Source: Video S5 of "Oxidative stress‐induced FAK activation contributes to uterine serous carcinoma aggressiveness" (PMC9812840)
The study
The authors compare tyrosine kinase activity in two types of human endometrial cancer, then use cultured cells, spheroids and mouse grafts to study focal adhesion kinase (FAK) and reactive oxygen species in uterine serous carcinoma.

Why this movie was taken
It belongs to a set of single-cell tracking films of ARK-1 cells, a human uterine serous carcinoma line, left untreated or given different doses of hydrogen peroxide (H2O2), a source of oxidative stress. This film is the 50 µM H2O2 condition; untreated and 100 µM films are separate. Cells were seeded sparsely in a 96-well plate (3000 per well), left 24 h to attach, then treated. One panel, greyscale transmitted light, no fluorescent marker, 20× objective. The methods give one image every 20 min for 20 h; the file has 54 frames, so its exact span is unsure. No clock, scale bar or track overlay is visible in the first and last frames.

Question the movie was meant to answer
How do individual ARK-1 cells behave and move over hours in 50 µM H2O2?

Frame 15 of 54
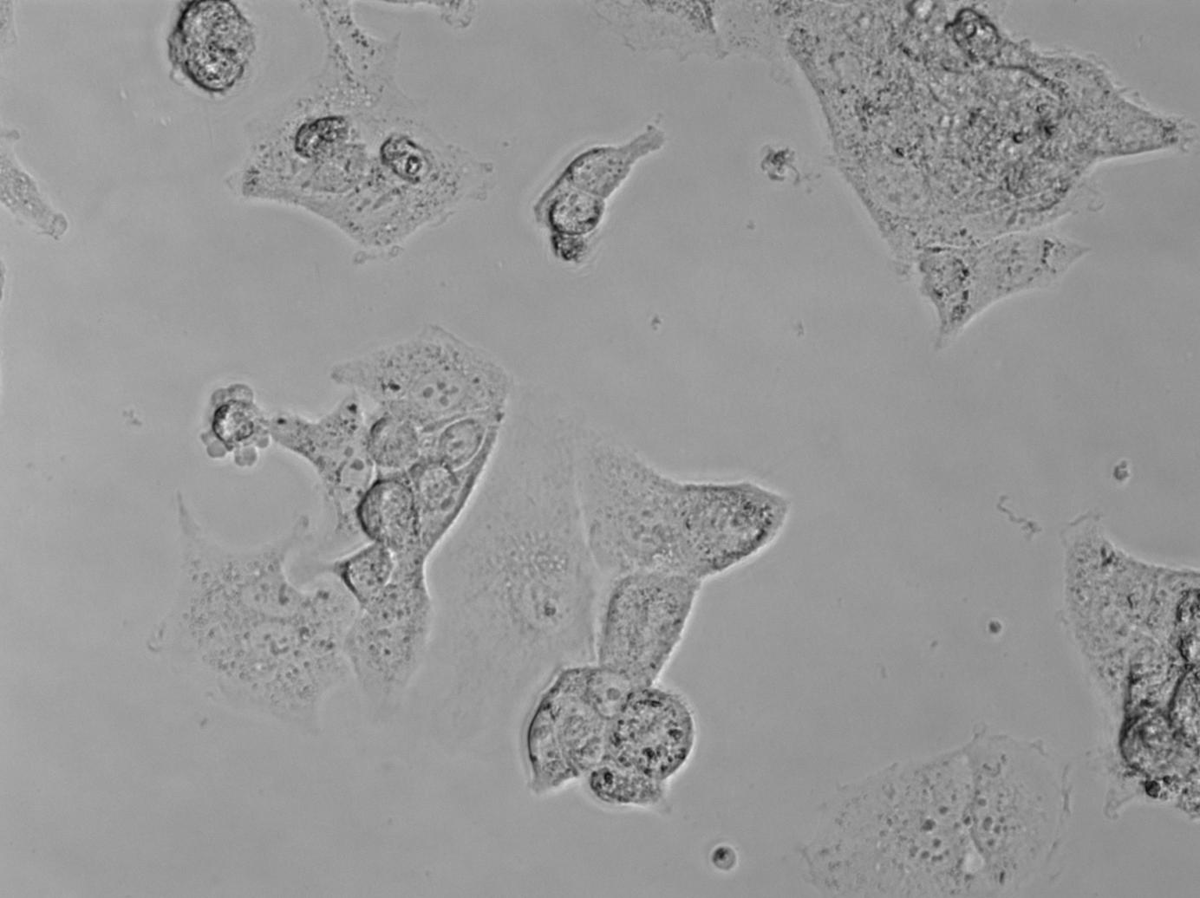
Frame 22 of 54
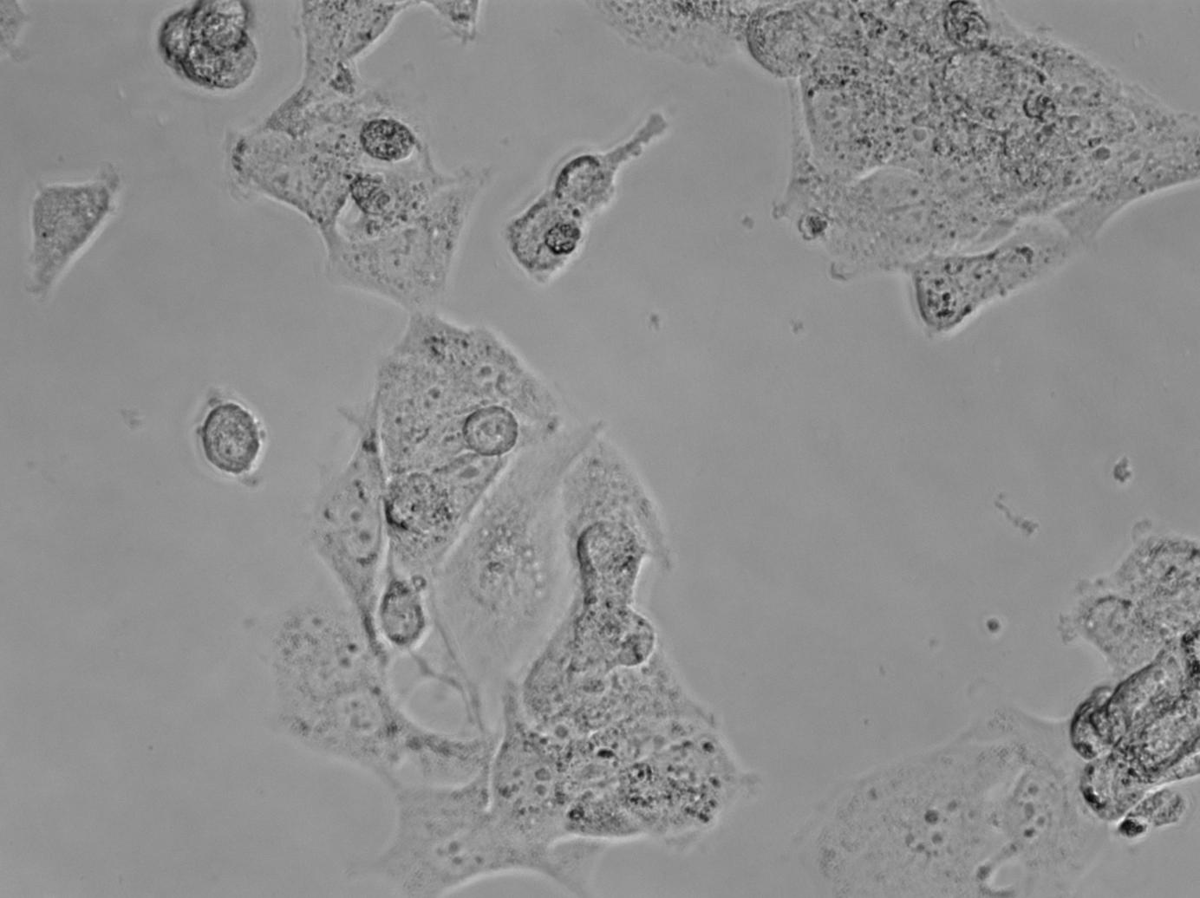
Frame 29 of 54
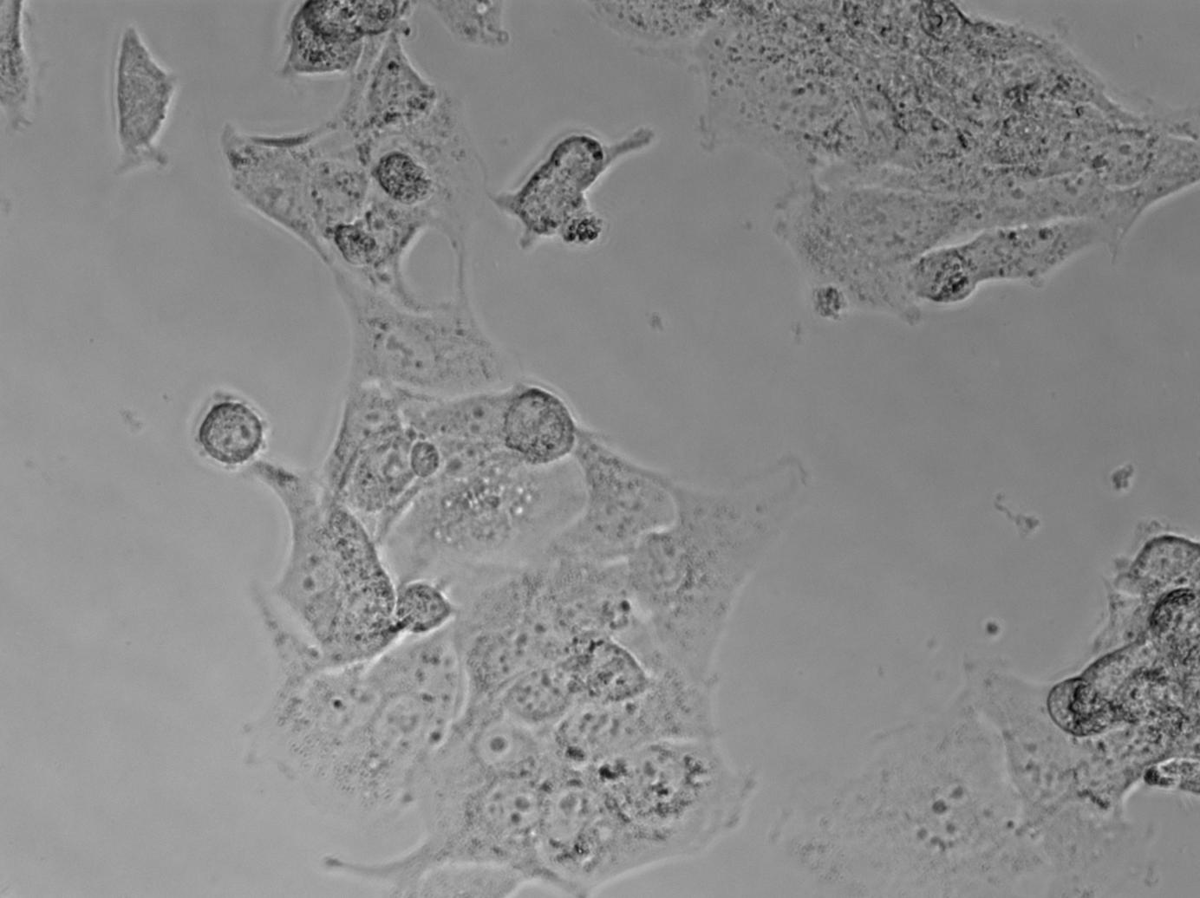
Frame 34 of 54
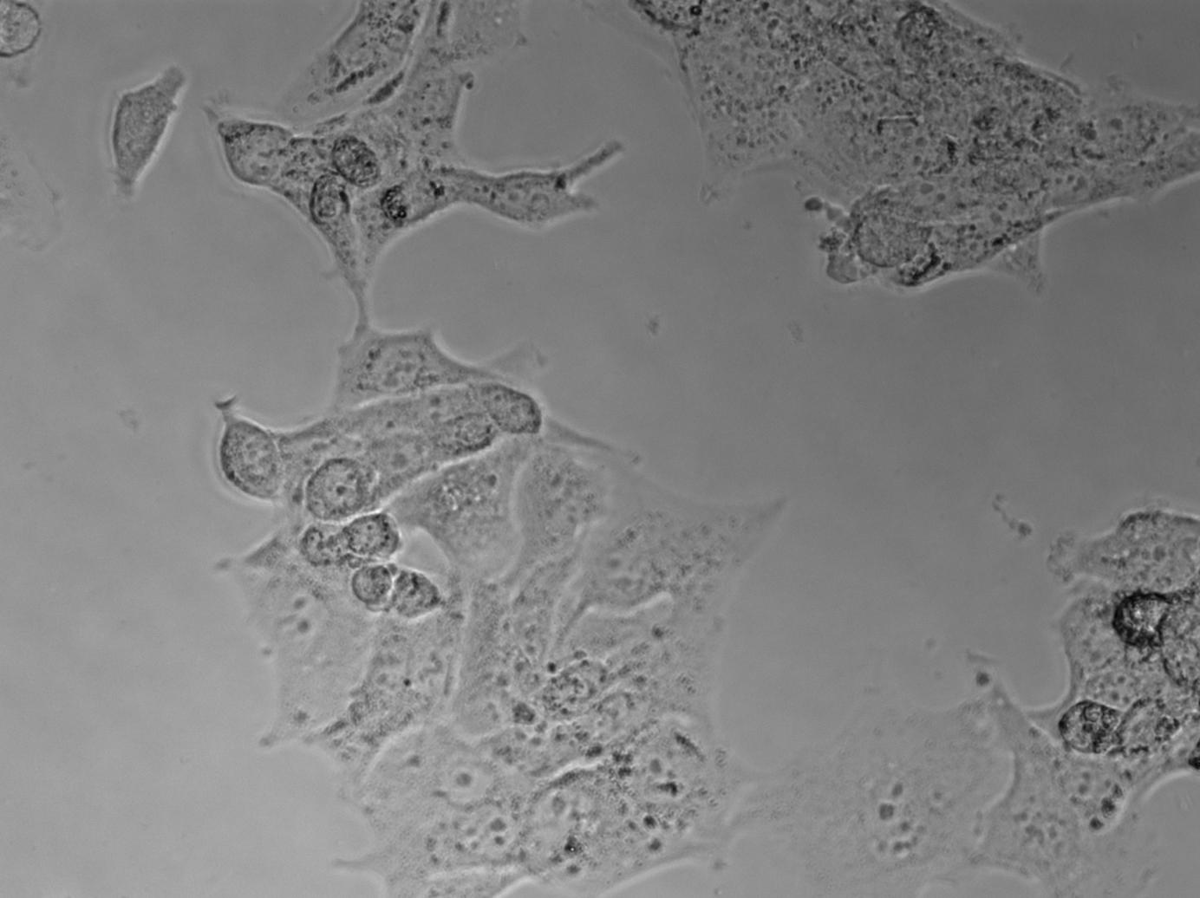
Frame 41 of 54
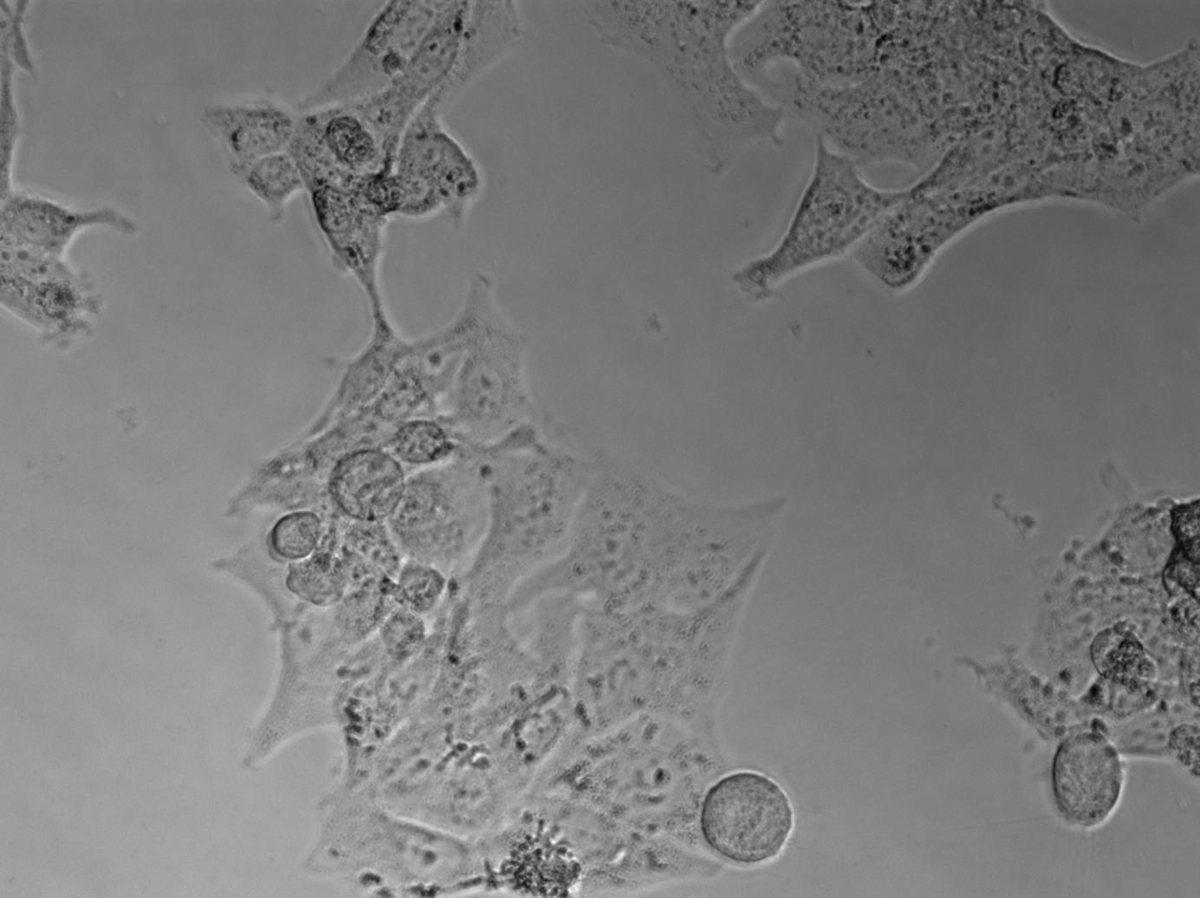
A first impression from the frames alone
A strongly blebbing, detached cell regains its cortex, reattaches, appears to divide, and a daughter crawls away. Frames: large lobed blebs surround the cell in frames 14-17. It is nearly smooth by 19-22 and stays spherical for many frames. Nucleolus-like spots in frames 29-31 suggest an interphase nucleus, so this was not one long mitosis. It becomes a pointed, attached cell at 34, rounds again at 35-40, forms two bodies at 41, and one becomes a spindle at 51-54. Knowledge: bleb retraction needs actin and myosin to reassemble under the membrane. Inference: this looks like survival of near-complete detachment followed by re-entry into division, which matters for FAK-dependent survival and for scoring death by shape. Whether peroxide triggered it is unknown.

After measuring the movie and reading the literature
A loose, blebbing cancer cell recovers and divides
One cancer cell that looked as if it might be dying, round, covered in bubbles and barely held to the dish, became smooth, rejoined its neighbours and appeared to divide, with one daughter crawling away; one blebbing cell in each of three other films, one of them without peroxide, also recovered, but none of those was seen to divide.

What cannot be tested comes first: the films carry no marker for cell death, actin or chromatin, and events were not counted blind, so cause and mechanism are open. The complete sequence was seen in one cell, in one of six films.

For that cell the first reader's account holds. At the left edge of the central island it rounds up with large lobed blebs at frames 14-18, is nearly smooth at 19, blebs again at 21, and is a smooth sphere with small beads from 22. It is weakly held: four times it shifts about 60 px, roughly its own diameter, while debris on the plate moves under 3 px. It goes back and forth between the same two places, so a flexible tether is as likely as detachment. It becomes pointed at 33-34 and settles, round again, against the island at 35. Nucleolus-like spots are visible until 36 and not at 37, and at 41 two bodies of similar size replace the sphere. Both flatten, and the outer one is a spindle by 51-54.

Some measurements do not help this reading. The numerical spot contrast does not separate 28-36 from 38-40, so loss of nucleoli rests on the eye. The one body fitted at 41, doubled, gives about 70% of the sphere's volume; the other was not fitted. The 82 px step at 34-35 could not be checked against debris.

One correction: a blebbing cell, probably the same, is at that edge from frame 1 and alternates between blebs and thin protrusions. Recovery is the last of several swings, not a single rescue.

Recovery without division was seen in three further cells, one each in three of five other films: untreated, PF-573228 and defactinib. The matches are loose: the control cell stayed attached and had large lobes in about one frame, the PF-573228 blebs were small, and the defactinib cell blebbed again before spreading. They show that peroxide is not necessary for reversible blebbing; they give no rates.

The best account is dynamic, non-apoptotic blebbing of a viable, weakly attached cell that later divided, about 75% likely. Reversed apoptosis needs a caspase reporter to exclude.

The source text searched does not discuss this, and its tracking left out dividing cells. Fig. 5, which shows this experiment, contains migration and staining only; Figs 1-4 and 6 were not opened. The nearest paper opened, a review of recovery from apoptosis, already describes recovery after blebbing. The modest lesson is that rounding and blebbing in transmitted light should not be scored as death without following the cell.

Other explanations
1. Anastasis (reversal of true apoptosis): about 12%. For: rounding, blebbing and recovery fit its description. Against: blebs come and go, probably from frame 1; no fragmentation seen; one recovering cell in control. The deciding test, a caspase reporter, cannot be run.
2. Identity swap or overlap, so that the pair at 41 is not from the sphere: about 9%. For: about 60 px jumps, 82 px step at 34-35, neighbours underneath at 41-42, incomplete volume check. Against: only one free sphere in that space; 35-40 continuous; two similar bodies replace one.
3. One long mitosis from frame 14: about 3%. Against: nucleolus-like spots at 28-36 and a pointed shape at 33-34, read by eye.
4. Stage or focus artefact: about 1%. Fixed debris does not move with the sphere up to frame 30.
Separate question: peroxide as trigger. Untested; one recovering untreated cell shows only that peroxide is not necessary for reversible blebbing.

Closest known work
Nearest paper opened: PMC6170572 (passages), anastasis review. Same: blebbing, shrunken cells recover and recovered populations can proliferate. Differs: apoptosis shown by markers and wash-out of the inducer; here no marker and no wash-out is described. Left as new: only the one-cell sequence in this cell line, with hours of loose interphase rounding before an apparent division.
Abstracts or openings only, not opened:
PMC6414319: dynamic, non-apoptotic blebbing in freshly plated human embryonic stem cells, stopped by laminin and limiting attachment; the closest in kind. Differs: cell type, just passaged.
PMC10753850: commentary on blebs as signalling hubs in melanoma and anoikis resistance. Differs: mechanism, no such sequence in the opening.
PMC7339229: FAK inhibition or knock-down reduces drug-induced blebbing in endothelial cells. Differs: FAK promotes blebbing there.
PMC4807848: bleb-like protrusions store surplus surface when spread cells round up; may fit the small beads.

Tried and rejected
Gradient-threshold segmentation merged halo and neighbours; areas discarded, rim-circle fit used instead. Dark-spot contrast as a number for nucleoli failed: it does not separate 28-36 from 38-40. Debris templates A and C failed; B used only up to frame 30. Stage jump rejected for 18-25. One long mitosis judged unlikely. The dark clustered body on another cell in the main film looks like debris or a dead remnant carried by living cells, not counted. The four-body cluster in 100 µM frame 8 looks like two neighbours dividing together, not blebs. The PF-573228 cell had not visibly divided by 72. Not run: blind count of bleb-and-recover events and of failures in every film; opening the remaining figures and nearest papers (call budget used up).

